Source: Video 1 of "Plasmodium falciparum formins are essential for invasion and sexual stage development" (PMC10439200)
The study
The authors tag and conditionally delete the actin-nucleating protein formin 1 (FRM1) in blood-stage parasites and ask what it does. Merozoites are the invasive form that develops inside a schizont, the late stage within a red blood cell (RBC).

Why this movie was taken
It is the control for the deletion movies. FRM1-HA parasites (HA-tagged FRM1 that can be deleted with rapamycin) received only DMSO at ring stage, so FRM1 is kept. A late schizont is filmed among human RBCs. Fields were chosen where the schizont looked rounded, with internal merozoites discernible and highly condensed hemozoin (parasite pigment). Single-panel low-intensity brightfield, grey, no fluorescent marker; widefield microscope. The printed clock runs from 0 to 499 s. The text gives four frames per second, the methods 4 s per frame; the file has about 500 distinct images. Black arrows are the authors' annotations. Scale not given.

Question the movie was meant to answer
What do the control schizont, its merozoites and the neighbouring RBCs do over time?

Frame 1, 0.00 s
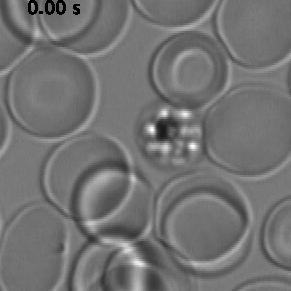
A late *P. falciparum* schizont sits among uninfected human RBCs, apparently poised for egress but still closed. Inside it, the parasite has divided into merozoites, which show as bright refractile bodies packed around dark hemozoin, the crystallised heme left from digested haemoglobin. A faint rim encloses the cluster, so the merozoites still seem confined. That rim is much weaker than the edges of neighbouring RBCs, probably because the parasite has consumed most of the host's haemoglobin, though early membrane leakage could look similar.

From other work, a kinase and protease cascade breaks the parasitophorous vacuole membrane and then the RBC membrane. Freed merozoites attach to a new RBC, often deforming it, reorient their apical end, form a tight junction and enter using an actin-myosin motor. FRM1 is thought to nucleate the actin filaments this motor pulls on. Here, DMSO treatment leaves FRM1 in place, so the movie sets the baseline for release, dispersal, attachment and entry.

The nearby RBCs are smooth-edged, one dimpled cell and one broad cell lying right against the schizont as potential hosts. No free merozoites or clear invasion are evident. Brightfield cannot show FRM1, actin or which membrane forms the rim.

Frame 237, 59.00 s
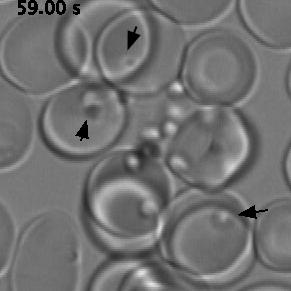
The schizont has ruptured, and at least two merozoites have probably already entered new RBCs. Merozoites spill from one side of the cluster at 3-4 s. By 6 s the rim is gone and they are scattered, with the hemozoin residue cast loose. Release therefore took about 3 s, probably once membrane and cytoskeleton gave way.

Two contacts then follow the same course. The RBC on the opposite side creases at an arrowed merozoite from 11 to 15 s and smooths, and the parasite fades from about 17 to 23 s. The broad neighbour puckers from 16 to 21 s and re-rounds, and its merozoite loses nearly all its brightness between 24 and 31 s. In other work about 10 s of deformation precedes about 10 s of internalisation, and an actin inhibitor blocks entry and most strong deformation (PMC4344246). Retained FRM1 would fit, but this control alone cannot test it, and defocus could mimic the fading.

Both hosts then change shape. The opposite RBC folds into a deep cup, perhaps partly tipping on edge, at 25-32 s and largely re-rounds by 39 s. The broad neighbour turns angular from about 31 s and is puckered at 59 s, perhaps early echinocytosis. By then arrowed bodies lie within the opposite RBC, a group of overlapping RBCs and a pair beyond the broad neighbour; others remain outside.

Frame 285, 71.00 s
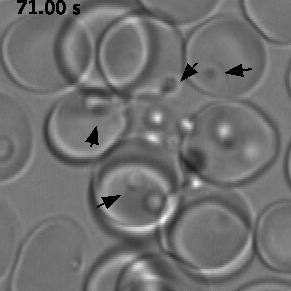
Several merozoites are probably completing entry, while the strongly deformed RBCs relax. In the pair beyond the broad neighbour, the arrowed merozoite dims from a bright body to a faint dark spot over about 10 s, ending near 62 s. In the overlapping group, one arrowed body shrinks to a trace by about 62 s, and a second sits as a dark body at the group's margin from 62 s. Loss of contrast is expected when a parasite passes from medium into haemoglobin-rich cytosol of closer refractive index, although a focus shift could mimic it.

New contacts also appear. The dimpled RBC, which touches the broad neighbour, gains a dark body at the edge of its dimple from about 63 s as the dimple flattens. From 67 s an arrowed merozoite shifts inward from the rim of a hollow in another overlapping pair; I call this the cupped RBC, a different cell from the one that buckled earlier. Such inward movement fits entry driven by the actomyosin motor, known elsewhere to take tens of seconds.

The broad neighbour loses its creases and rounds up by 71 s, with a small dark spot at its centre where its merozoite probably entered, though bright merozoites still overlie it. Other merozoites remain outside, and the hemozoin residue drifts passively against this cell.

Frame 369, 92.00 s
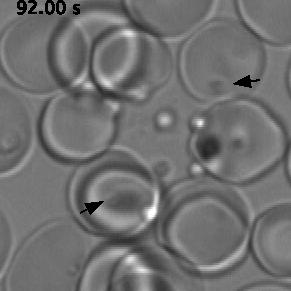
Entry seems to be giving way to the period just after invasion, with arrowed parasites now faint bodies moving within their hosts' outlines. In the cupped RBC, the arrowed merozoite reaches the middle of the hollow by 78 s, stays near there until 85 s, then fades as the RBC tilts or changes shape. It is probably internalised, although a parasite resting on the concave surface could look similar. A second merozoite remains bright at that hollow's edge, so is more likely still outside.

The arrowed dark body in the dimpled RBC stays in view throughout and shifts toward the cell edge as the host flattens, so it is either inside or held against the membrane. The faint spot in the pair beyond the broad neighbour also persists, supporting earlier entry there. The dark body at the overlapping group's margin is lost from view by about 76-78 s, so its fate is unresolved.

The broad neighbour keeps a dark inner spot and turns angular again, while the overlapping RBC's margin becomes uneven. This may be early echinocytosis, the post-invasion shrinkage known elsewhere, but adherent merozoites could also distort them. At least one merozoite remains free.

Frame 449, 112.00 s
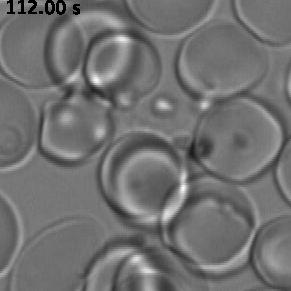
One probable host is now beginning to crenate. In the pair beyond the broad neighbour, the RBC outline over which an arrowed merozoite faded by about 62 s is notched at 98 s and scalloped along the same stretch of rim by 107-112 s. A lag of about 35 s fits the 31-38 s reported between entry and echinocytosis (PMC4344246). The cupped RBC has drifted against this pair, so contact could also distort it, and no cell has become spiky.

The broad neighbour keeps its small dark inner spot in nearly the same place while the hemozoin and bright merozoites shift around its edge, which favours an internalised parasite. A loose merozoite approaches this cell, separates, approaches again around 102 s and then drifts off, suggesting weak, reversible contact without commitment.

The dimpled RBC keeps its arrowed body in view until about 102 s, then loses it as the cell tilts. By 109 s it has a small crease beside a merozoite wedged between it and the broad neighbour, probably through adhesion. The RBC beside the overlapping group, the one that buckled early and carried arrowed merozoites, gains two bright bodies from about 102 s and turns angular. Echinocytosis after an earlier entry or pulling by newly attached merozoites could explain this.

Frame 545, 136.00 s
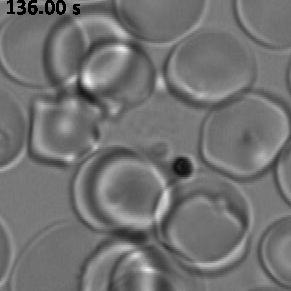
Post-invasion shape change is probably under way in several hosts. The RBC that buckled early and carried arrowed merozoites goes from bluntly angular to nearly square with pointed corners (the squared RBC from here on), while the broad neighbour becomes more polygonal. The scalloped rim in the pair beyond it also persists. This fits early echinocytosis, linked elsewhere to ion and water loss after invasion, though the squared cell still carries a bright merozoite that could be pulling on it. A second body at its margin turns from bright to dark by 124 s and leaves a notch: possible late entry, or tilt or defocus.

The cupped RBC shows a faint dark body in its hollow again from about 118 s, which strengthens the case for an internalised parasite. The broad neighbour's inner spot also persists after the hemozoin has left its edge, so it is not pigment.

The dimpled RBC above it smooths its crease, suggesting the wedged merozoite's contact was transient. A free merozoite wanders over to its margin by 136 s. The compact hemozoin drifts off beside a pale round body, perhaps schizont remnant.

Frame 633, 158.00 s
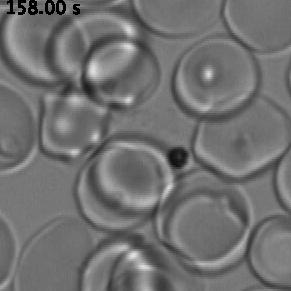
Invasion and surface exploration still overlap about two and a half minutes after egress. The free merozoite that reached the RBC above the broad neighbour is now within that cell's outline. It appears near the far margin by 140 s, reaches the centre by about 147 s and stays there. Its host neither buckles nor creases, and the parasite stays bright instead of fading like the earlier presumed invaders, so it more probably lies on the surface, perhaps settled in the dimple, than inside.

The cupped RBC's dark body is clearest around 143-147 s, then becomes obscured as the cell changes tilt, still consistent with an internal parasite. The pale body near the hemozoin reaches this cell's edge around 151 s, where a dark mark remains. It may therefore be a merozoite rather than the remnant I suggested.

The broad neighbour keeps its inner spot and becomes sharply polygonal, even though the bright merozoite over it is no longer seen. That favours early echinocytosis, although crowding could contribute. The squared RBC stays angular, without spikes.

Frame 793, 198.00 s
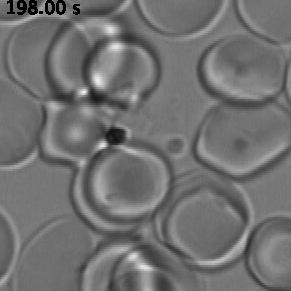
A late entry has probably just taken place in the RBC above the broad neighbour. Its arrowed merozoite keeps its full brightness on the surface to 165 s, loses about half by 170 s and nearly all by 174 s. It is then a faint dark spot that persists to 198 s and resembles the broad neighbour's inner spot. Fading over about 9 s matches the roughly 10 s reported for internalisation (PMC4344246), and here it came without strong host buckling. Defocus could contribute, although a bright spot on the squared RBC persists. This is the once-dimpled RBC, which already carried an arrowed dark body from 65 to 102 s, so it may now hold two parasites. It then becomes more oval, perhaps through tilt or early volume change.

In the overlapping group, the rounder RBC develops a notch by 171 s where a bright merozoite sat. The merozoite blurs, and a dark body shows briefly inside at 185 s, so adhesion or attempted entry is plausible but unresolved.

The squared RBC and broad neighbour stay angular without spikes. The hemozoin drifts over to the squared RBC, leaving behind a pale round body, either a free merozoite or schizont remnant.

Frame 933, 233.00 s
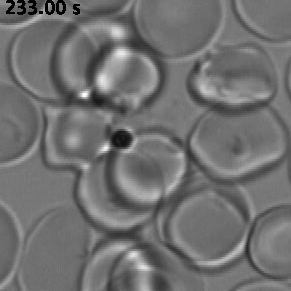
The RBC above the broad neighbour is probably entering echinocytosis, which strengthens the case that its late merozoite did invade. It is still smooth at 204 s, but small bumps line one margin at 208-216 s, and by 221-233 s its surface is furrowed and uneven, hiding the inner spot. This starts about 35 s after the presumed entry, close to the 31-38 s average reported elsewhere (PMC4344246). In that view, calcium entry and loss of potassium, chloride and water crumple the host membrane. The dark body it carried from 65 s is a less likely trigger on its own, since the cell stayed uncrenated for about 100 s after that body was lost from view. Another merozoite pulling on the surface could also crease it, but none is clearly visible there.

The broad neighbour keeps its inner spot and stays polygonal without such furrowing, so presumed hosts are not responding in step.

The RBC touching the hemozoin slides over to the pale round body, which sits as a dark bump on its margin from 210 s and flattens by 233 s. This could be a merozoite or remnant; neither adhesion nor entry is established. The squared RBC is largely unchanged.

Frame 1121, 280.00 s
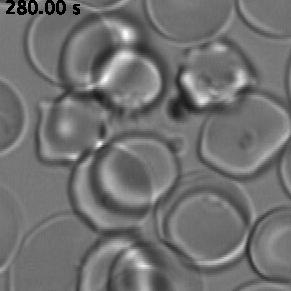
The RBC above the broad neighbour has become a full echinocyte, the clearest post-invasion response so far. Its furrows sharpen into bumps by 249-256 s, and by 264 s it is compact with blunt projections around its margin, which it keeps to 280 s. Crenation thus took about 50 s from the first bumps, consistent with progressive ion and water loss. The narrower outline suggests shrinkage, though some may come from tilt. Dark spots inside appear at 264-272 s, but spicules seen end-on could hide or mimic the parasite.

The broad neighbour still has not crenated. Its inner spot looks like a tiny ring at 264 and 280 s, probably a focus effect, since it is early for ring-stage remodelling.

The pale round body stays at its RBC's margin and protrudes outside by 280 s, so the earlier flattening was not entry. The hemozoin drifts loose across the gap to the echinocyte's edge, well after crenation began, so it did not trigger it.

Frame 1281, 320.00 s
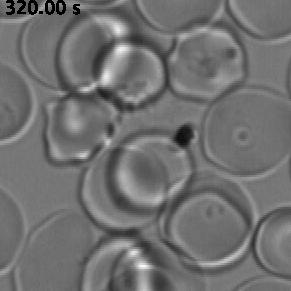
The echinocyte is now partly recovering its shape, suggesting its crenation was a reversible volume and membrane response rather than lasting damage. Its blunt projections flatten from about 287-293 s, and by 320 s it is a broader, smoother polygon. Recovery fits restored ion and water balance, although infected RBCs elsewhere stay crenated for 5-10 minutes (PMC4344246); the cell may also have settled flatter. Inside, a dark spot near its margin persists from about 293 s beside fainter central marks. One may be a parasite, but which is unclear.

The broad neighbour rounds up by about 300 s and keeps its ring-like inner spot, still consistent with an internal parasite. Its angular phase began just after its merozoite faded and lasted over four minutes, so an incomplete echinocytosis fits, though contact with neighbours could contribute.

In the overlapping pair just beyond it, the once-scalloped rim is smooth and two small dark spots are clear from 287 s, near where an arrowed merozoite faded at 52-62 s. At least one is therefore plausibly a parasite. The squared RBC stays distorted. The hemozoin drifts free of the echinocyte to the RBC bearing the pale body, obscuring that body.

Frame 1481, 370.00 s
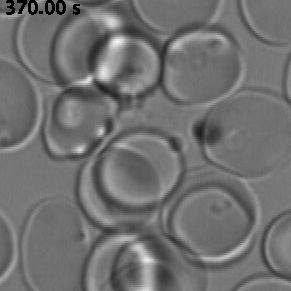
The echinocyte has nearly regained a smooth outline, completing one cycle of crenation and recovery that fits restored ion and water balance in its cytoplasm. Its corners soften from about 345 s, and by 370 s it is rounded, roughly 100 s after peak crenation. As the furrows clear, two faint ring-like marks show near its centre from about 356-362 s, each resembling the broad neighbour's spot. Two internal parasites would fit, because two arrowed merozoites were seen on this RBC, at 65-102 s and at 165-178 s. The dark spot near its margin persists separately and is unexplained.

The squared RBC keeps its corners until about 362 s, then rounds while a dark body stays at its edge, so it too is relaxing without having become spiky. In contrast, the rounder overlapping RBC still has the beaded margin it has shown since about 280 s, and its centre darkens from 362 s. Partial crenation or adherent merozoites could explain this, as could tilt.

The hemozoin drifts to the broad neighbour, whose spot loses its ring shape, possibly through defocus. The former pale body stays at its host's margin, now a dark bump, which suggests stable attachment without entry.

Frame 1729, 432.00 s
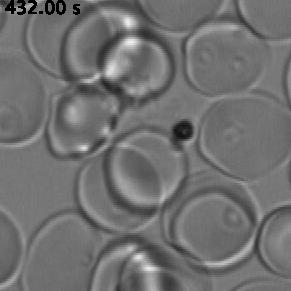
The invaded RBCs are now mostly quiet, and the former echinocyte stays smooth through 432 s, so its recovery looks stable. Its two ring-like marks are repeatedly visible from 380 s and change spacing as the cell tilts. It may therefore hold two parasites, matching the two arrowed merozoites seen on it, although the first one's entry was not clear and one mark could be a membrane feature. The broad neighbour regains its ring-like spot once the hemozoin leaves, so the earlier loss was probably optical. In the overlapping pair beyond it, the two dark spots give way by about 400-411 s to one ring-like mark nearer the edge. Such marks fit newly internalised parasites rounding up in their vacuoles, but defocus rings could look similar.

The rounder overlapping RBC keeps short knobs on one margin to about 411 s, and they are less distinct by 432 s. They never spread, so any crenation stays partial; attached merozoites remain possible. The squared RBC shows a small dark dot inside from about 372 s, possibly a parasite from its early arrowed contacts. It still has bodies along its edge and looks angular again at 401 s, so its relaxation is incomplete. The pale body also remains attached, without visible entry.

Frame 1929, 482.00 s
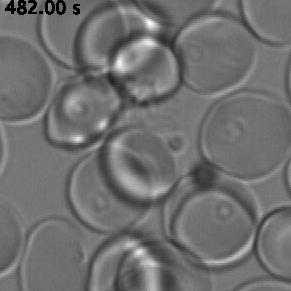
By about eight minutes the system looks like a mix of settled infected cells and merozoites that probably will not enter. The broad neighbour and the overlapping pair beyond it stay smooth and keep their ring-like spots, consistent with intracellular parasites. The former echinocyte also stays smooth, but its two marks fade by 482 s, more likely through tilt or defocus than parasite loss.

Similar rings are clear by 465 s in the squared RBC, the rounder overlapping RBC and the RBC partly beneath the pale body's host. Each lies in a cell or overlapping group where an arrowed merozoite was seen within the first 100 s, so these are probably parasites coming into focus, though overlap hides which cell of each group was entered. The squared RBC also keeps edge bodies that switch between dark and bright, a focus effect. They could be attached merozoites or blunt projections of a partly crenated membrane.

The pale body now lies just outside its host as that RBC tilts, so its attachment was looser than I suggested. The hemozoin drifts across the broad neighbour's outline and out again, showing that overlap alone does not prove internalisation.

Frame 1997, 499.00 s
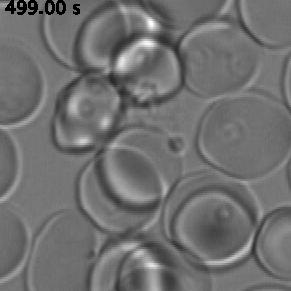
The infected cells stay quiet to the end of the movie, with no new invasion or crenation. The former echinocyte's ring-like marks reappear by 490 s and remain faintly visible at 499 s, so their fading at 482 s was probably optical, and two internal parasites remain plausible. The broad neighbour keeps its ring-like spot. In the overlapping pair beyond it, the spot holds its place while the hemozoin drifts across as a blurred shadow, so it is separate from the pigment, which probably lies above or below the cells.

The pale body's host broadens as it tilts, and its margin reaches the nearly stationary body again, so cell movement, not a parasite actively attaching, explains the renewed overlap. The ring in the RBC partly beneath it is faint from 496 s, which may also be optical because it was repeatedly visible until then. The squared RBC keeps a ring-like mark beside its edge bodies.

With FRM1 retained, the movie thus shows egress, strong host deformation, several probable entries and a range of reversible shape changes, from angular or scalloped cells to one full echinocyte, while some merozoites apparently fail to enter.

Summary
The late schizont holds its merozoites around hemozoin until egress frees them to find, grip and enter new RBCs. It ruptures at 3-6 s. From 11 to 21 s merozoites crease two RBCs, then fade over about 6-7 s each, at 17-23 s in the RBC on the opposite side and 24-31 s in the broad neighbour, so both probably take in a parasite. In other work, deformation reflects adhesin grip and actomyosin pulling, with FRM1 thought to supply the actin filaments.

Further arrowed merozoites fade at 52-62 s in the pair beyond the broad neighbour and, less clearly, in the overlapping group and the cupped RBC by 98 s. The dimpled RBC carries one dark body from 65 to 102 s and a second merozoite that fades at 165-174 s.

Hosts then change shape. The broad neighbour is angular until about 290 s, the pair scallops from 98 s, and the RBC that buckled at 25-32 s becomes squared from about 102 s. The dimpled RBC crenates from 208 s, peaks near 264-280 s and is nearly smooth by 370 s, which fits reversible ion and water loss. By the end these cells are quiet, with ring-like marks inside.

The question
With FRM1 retained, the schizont ruptures, its merozoites disperse and attach, nearby RBCs deform and recover, and several merozoites probably invade. The movie answers this partly. Egress, host deformation (11-39 s) and crenation with recovery (208-370 s) are clear. Entry rests on repeated fading within 6-10 s, close to the reported 10 s (PMC4344246), on shape change following it, and on inner marks persisting to 499 s. Brightfield cannot reliably separate internal from overlying parasites, so invasions cannot be counted exactly. Crenation alone is not proof either: in the paper's FRM1-deletion video some RBCs are already crenated before egress. As a single control, this movie cannot show what FRM1 does.

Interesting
First, hosts respond unequally. The full echinocyte is the RBC that carried two arrowed merozoites and later shows two ring-like marks, whereas other probable hosts only become angular or scalloped. Two entries might load the cell with more calcium, but this is one cell and my confidence is low. Elsewhere, 73-92% of invasions were followed by echinocytosis (PMC4344246), so variation is expected. Calcium-dye imaging with fluorescent merozoites could test it.

Second, the late merozoite rests on its host for about 20 s and then fades at 165-174 s without strong buckling, although the first two fading merozoites creased their hosts. Deep deformation may be dispensable, perhaps in a host already altered by an earlier parasite. My confidence is low to moderate, since defocus could mimic dimming. Fast three-dimensional imaging of labelled membranes could relate deformation to entry.

Third, bodies stay on the squared RBC from about 102 s to 499 s, beside an inner dark dot or ring seen from about 372 s. They may be stalled merozoites on an infected cell, or blunt projections of its crenated membrane. Persistence is fairly sure, identity is not. Markers for tight junctions and apical secretion could show whether merozoites are there and where they stop.

